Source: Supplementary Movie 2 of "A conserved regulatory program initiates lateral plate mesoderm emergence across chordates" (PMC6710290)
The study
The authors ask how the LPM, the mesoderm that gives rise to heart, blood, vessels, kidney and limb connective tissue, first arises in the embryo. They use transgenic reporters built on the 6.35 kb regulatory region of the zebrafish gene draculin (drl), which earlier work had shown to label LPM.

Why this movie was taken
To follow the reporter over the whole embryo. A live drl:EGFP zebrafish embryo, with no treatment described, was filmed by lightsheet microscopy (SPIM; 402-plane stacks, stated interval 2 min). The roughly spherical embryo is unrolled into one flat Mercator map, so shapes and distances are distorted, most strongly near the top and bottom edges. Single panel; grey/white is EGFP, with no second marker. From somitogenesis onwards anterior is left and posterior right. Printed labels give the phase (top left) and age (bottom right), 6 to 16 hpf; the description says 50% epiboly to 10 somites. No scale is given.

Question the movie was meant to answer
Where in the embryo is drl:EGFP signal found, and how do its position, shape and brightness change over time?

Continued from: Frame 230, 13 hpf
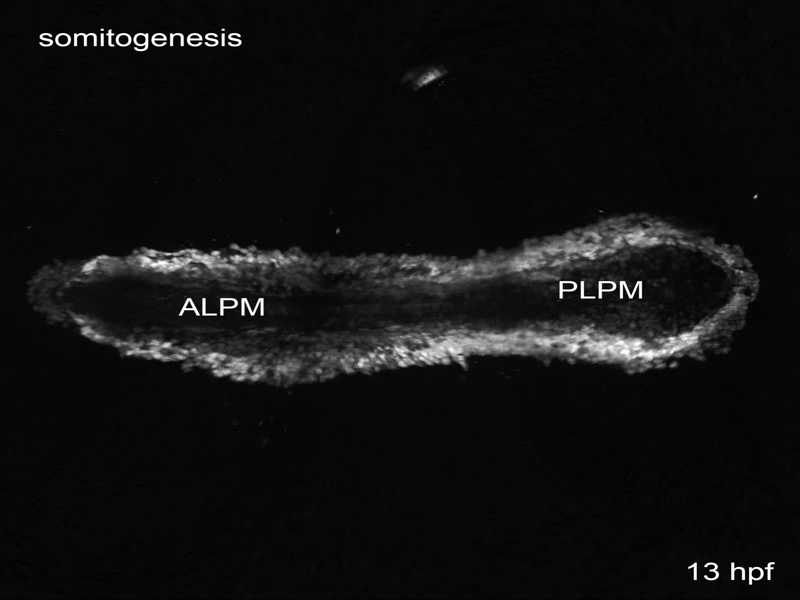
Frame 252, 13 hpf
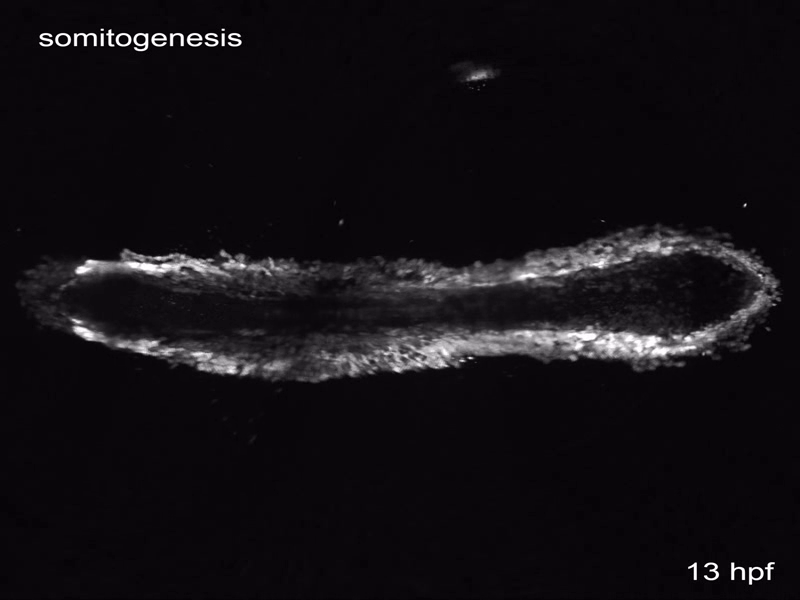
The early-somite embryo is sharpening mediolateral and anteroposterior differences within its LPM. One PLPM flank gains a thin, continuous strip of strong EGFP along its inner border, while its lateral cells stay dimmer and looser. This strengthens the case for early subdivision. In other zebrafish work, blood and vessel progenitors form medial stripes here and drl activity later favours cardiovascular and blood lineages, so the strip may mark them. Crowding could contribute.

Both ALPM bands now end anteriorly in compact, bright tips, a pairing that argues against one-sided optics. Local drl upregulation is plausible, perhaps in head-vessel or myeloid progenitors. The dim head cap remains distinct ahead.

The field lengthens by about 4–5%, with the tail advancing about twice as far as the head. Narrowing remains lopsided, but the polar smear now slides mainly tailward, so it no longer supports the long-axis roll I suggested. The tether has shrunk to specks, consistent with rejoining. Faint cells persist inside the PLPM loop, so not all have joined the bands or lost EGFP.

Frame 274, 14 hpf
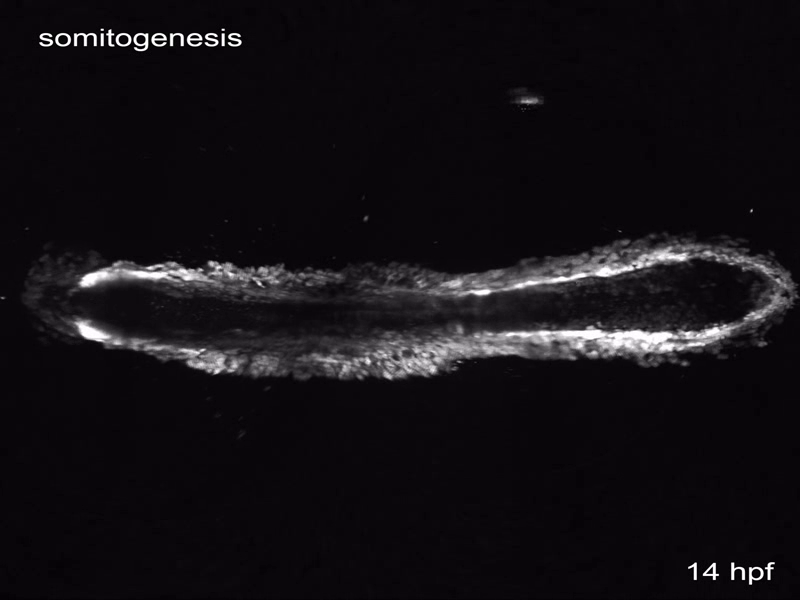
The embryo is dividing its PLPM into a medial and a lateral population. The second flank now gains its own thin, straight strip of strong EGFP along its inner border, and the first strip thickens into a nearly unbroken line that reaches the waist. This matched pattern makes one-sided optics unlikely. The medial cells brighten steadily while their larger, looser lateral neighbours do not, so selective drl activity, probably aided by packing, fits better than crowding alone. Blood and vessel progenitors remain the best guess for the strips; the dimmer cells may include kidney and mesothelial precursors.

Both ALPM tips also intensify and draw slightly closer together, while the trunk between them and the PLPM strips lacks comparably strong signal. Head-vessel or myeloid progenitors remain plausible.

The labelled field lengthens by only about 1%, but its parts move differently. The tail keeps advancing tailward while the broad lateral trunk cells keep sliding headward as before, so posterior extension continues. The head end now stops advancing and begins to edge tailward, against the trunk cells behind it. Drift of the whole embryo would carry all three the same way, so the front of the field is probably being compacted or bending out of the mapped surface.

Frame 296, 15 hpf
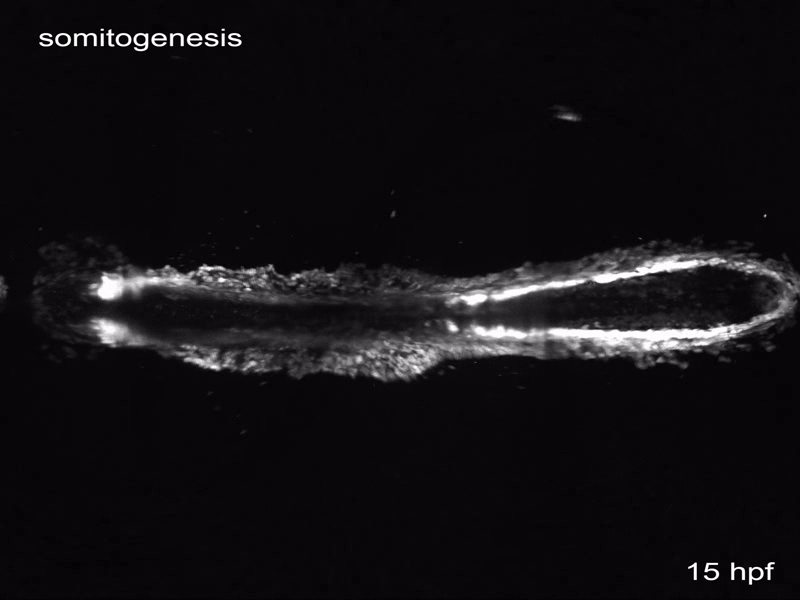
The PLPM is consolidating its two medial strips into distinct cords of high reporter activity. EGFP intensifies steadily on both sides and the bright line extends farther around the tail loop, while the lateral margins thin and stay dimmer. Continued selective drl activity plus compaction fits best, with blood and vessel progenitors still the likely identity. The strips also draw slightly closer together, as converging progenitors would, though they remain well apart. Near the waist, their anterior ends break into separate bright clumps, possibly small groups of progenitors gathering or newly upregulating drl.

The ALPM tips condense, one into a rounded, very bright clump, while the other becomes more diffuse, so their earlier symmetry weakens; depth or tilt could contribute. Both tips shift tailward, although the lateral trunk cells behind them are still moving headward, so drift cannot explain it. The tips are probably being compacted against the trunk, perhaps as the growing head deforms the mesoderm beneath it. The PLPM strips' front ends edge headward in step with the trunk cells beside them, so they may simply be carried along. The tail tip reaches the map's edge, where it may wrap round, so overall elongation is unreadable here.

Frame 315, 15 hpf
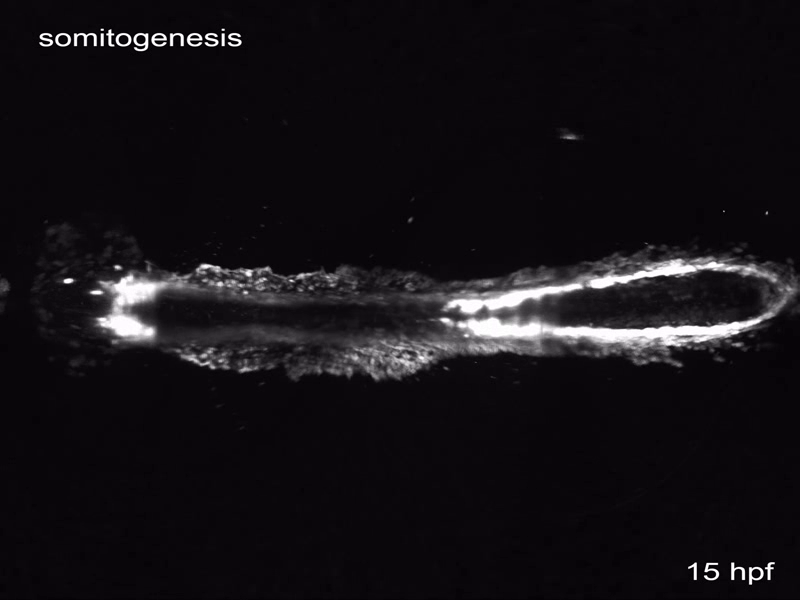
The embryo's medial PLPM cells are beginning to move toward the midline, front first. The two cords' anterior ends draw close to each other, steadily, while the tail loop stays wide open. Their inner edges, smooth before, become scalloped with small bulges and fine protrusions pointing medially. In other zebrafish work, angioblasts leave the PLPM for the midline at about this age, from front to back (PMC8863375), so these are probably early migrants, which favours vessel and blood identity for the cords. The bulges look roughly periodic, possibly shaped by neighbouring somites. EGFP keeps rising in the cords, partly through crowding.

At the head, the second ALPM tip brightens strongly, so the asymmetry I noted last time was temporary, and a thin, less bright bridge now forms between the two tips: the ALPM, too, is reaching the midline. A few very bright, separate cells appear ahead of the tips within the dim cap, as migrating early myeloid cells would. The cap's dim cells spread sideways on one side, consistent with dispersing hatching gland. In earlier images of this reporter at a somewhat later stage, both myeloid migrants and hatching gland were labelled (PMC4560818), which supports these guesses. The broad lateral cells between ALPM and PLPM gain no comparable signal.

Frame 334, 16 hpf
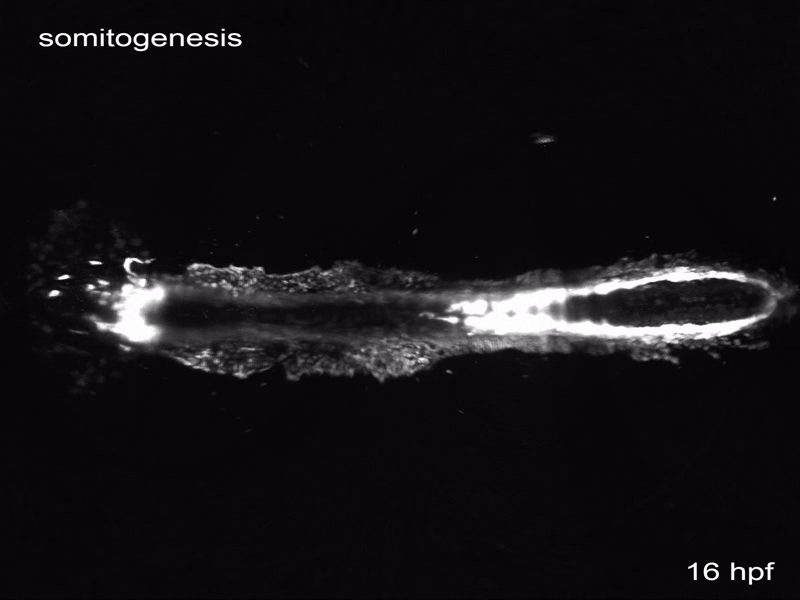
The PLPM's medial cells are now crossing to the midline, and the two cords join progressively from front to back. The small bulges lengthen into bright bridges, front ones first, until the anterior third is a ladder-like, nearly fused mass; the open loop behind it shortens and narrows. This strengthens the case for migrating angioblasts, which in other zebrafish work gather at the midline to build the trunk vessels. The bridges keep their positions along the axis and lie fairly evenly, about one thirty-seventh of the embryo's circumference apart. For an embryo of typical size that is some 50 to 60 micrometres, close to one somite, so somites may set the paths, although none is labelled. Glare from the saturated cords may fill some gaps, so EGFP gain there cannot be judged.

At the head, the bridge between the two ALPM tips thickens until they are broadly joined across the midline. More bright, separate cells scatter forward through the dim cap, and an elongated, hook-shaped cell or process appears beside one tip. Such dispersal fits early myeloid cells, perhaps with head-vessel cells.

The tail moves headward along with the polar smear, so drift may explain its retreat. The broad lateral cells between ALPM and PLPM barely change.

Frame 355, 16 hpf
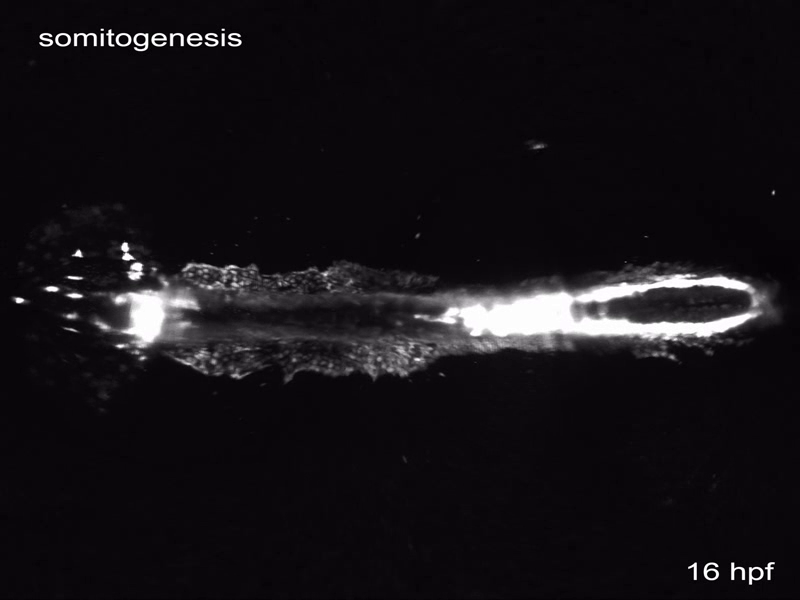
The PLPM's medial cells keep joining at the midline from front to back. The gaps in the anterior ladder fill in to give an almost continuous midline mass, while new bridges cross the front of the remaining loop one behind another and the loop narrows. This ordered sequence further supports angioblast migration, although saturation could hide gaps that remain. The tail end moves headward more than the polar smear does, so drift is not enough to explain it. Its increasing blur suggests that the tail bud may be lifting from the yolk and out of the mapped surface, rather than the tissue shortening.

At the head, the joined ALPM tips compact into a crossbar, and the separate bright cells scatter farther forward and sideways, strengthening the early-myeloid guess. The hook I described breaks up into a chain of compact cells, so it was probably a group of cells rather than one cell or process. Late on, a short streak extends tailward from the crossbar; it could be endocardial progenitors, which in other zebrafish work move backward and medially from the ALPM.

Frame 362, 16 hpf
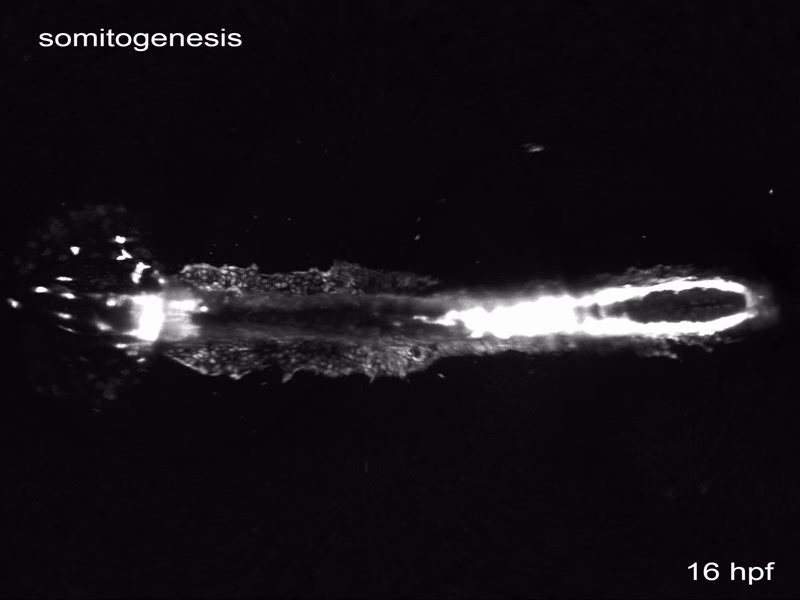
Cells are now leaving the joined ALPM tips toward the tail, while the head's separate bright cells continue to disperse the other way. The short streak behind the crossbar lengthens steadily, resolves into bead-like cells with one compact cell leading, and shifts slightly toward the midline. It advances tailward while the tail and polar smear creep headward, so drift cannot explain it. A dimmer, diffuse front follows on the other side, perhaps deeper or out of focus. This paired backward movement strengthens the endocardial-progenitor guess, since these cells move toward the forming heart in other zebrafish work, but EGFP cannot exclude head-vessel cells. Ahead of the crossbar, the cells move a little farther forward, more than drift alone would carry some of them, and change shape and spacing, as individually migrating myeloid cells would.

In the PLPM, bridges at the loop's front brighten and the loop narrows slightly, continuing midline joining. The broad lateral cells between ALPM and PLPM stay put, so strong EGFP and migration remain confined to the two medial populations.

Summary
The embryo first switches on the drl reporter broadly in mesendoderm, then shapes that field by cell movement, and finally concentrates strong EGFP in medial LPM cells. At 6 hpf, marginal cells carry barely detectable EGFP. By 9 hpf they have brightened and spread into a belt between an animal area that stays unlabelled and a shrinking yolk side; some are packed in dense flanks and others scattered, the latter probably including endoderm, since many cells carry both drl and sox17 reporters in a companion movie. After a brief whole-embryo roll late in the 9 hpf hour, convergence gathers these cells into two bands joined around the tail, and extension then lengthens the field until about 13 hpf. EGFP rises little beyond what crowding could explain between 10 and 12 hpf, so movement probably does most of this shaping. From about 13 hpf, the inner PLPM borders and the ALPM tips brighten while lateral cells stay dimmer, suggesting selective drl activity, although packing also contributes. By 15–16 hpf, the PLPM cords join at the midline from front to back, as migrating angioblasts would. The ALPM tips bridge the midline at about the same time, and bright cells scatter through the head, probably early myeloid cells.

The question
EGFP begins in a faint marginal band (6 hpf) and becomes a broader, brighter belt of cells (9 hpf). This condenses into a continuous outline of bilateral bands joined posteriorly (11 hpf), then narrows and elongates with bright medial PLPM strips and ALPM tips (14 hpf). At 16 hpf, the strongest signal lies in the ALPM crossbar, scattered head cells, the anterior midline mass and the remaining PLPM loop; broad lateral cells stay dimmer and may include heart-muscle and pectoral-fin precursors, which earlier work with this reporter places among its bilateral ALPM cells (PMC4560818). The movie answers position and shape clearly, but brightness only partly: EGFP persists, packing, viewing angle and map stretching affect intensity, and late signal saturates. It cannot establish cell identity or when LPM fate is set.

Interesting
First, the PLPM cords join front to back through roughly regular bridges, spaced close to one somite length (15–16 hpf). In other zebrafish work, somite shape changes open a midline space for angioblasts from front to back (PMC8863375), so somites may set both order and spacing. The order is clear here; somite guidance of individual bridges is a guess. Imaging drl:EGFP with an angioblast reporter and a somite marker, then disrupting somite boundaries, would test it.

Second, a dim cluster can be followed from the animal-leading front of the gastrula (about 7 hpf) to the head end, where it stays distinct ahead of the ALPM and disperses late. It is probably prechordal mesendoderm becoming hatching gland, which earlier work found labelled by this reporter (PMC4560818), so the reporter is not strictly LPM-specific. I am fairly confident of this; photoconverting the cluster at 7 hpf and staining for a hatching-gland marker such as ctslb (hgg1) would test the continuity.

Third, bright cells leave the ALPM tips in two directions: separate cells scatter forward, while a beaded streak moves tailward. They could be myeloid and endocardial progenitors, respectively. The reporter labels both groups slightly later (PMC4560818), and endocardial progenitors set out for the midline at about 15 hpf (PMC9148566). The divergence is fairly clear, but the identities remain tentative here. Single-cell tracking with spi1b (pu.1) and endocardial reporters, plus loss of spi1b or npas4l (cloche), would separate them.

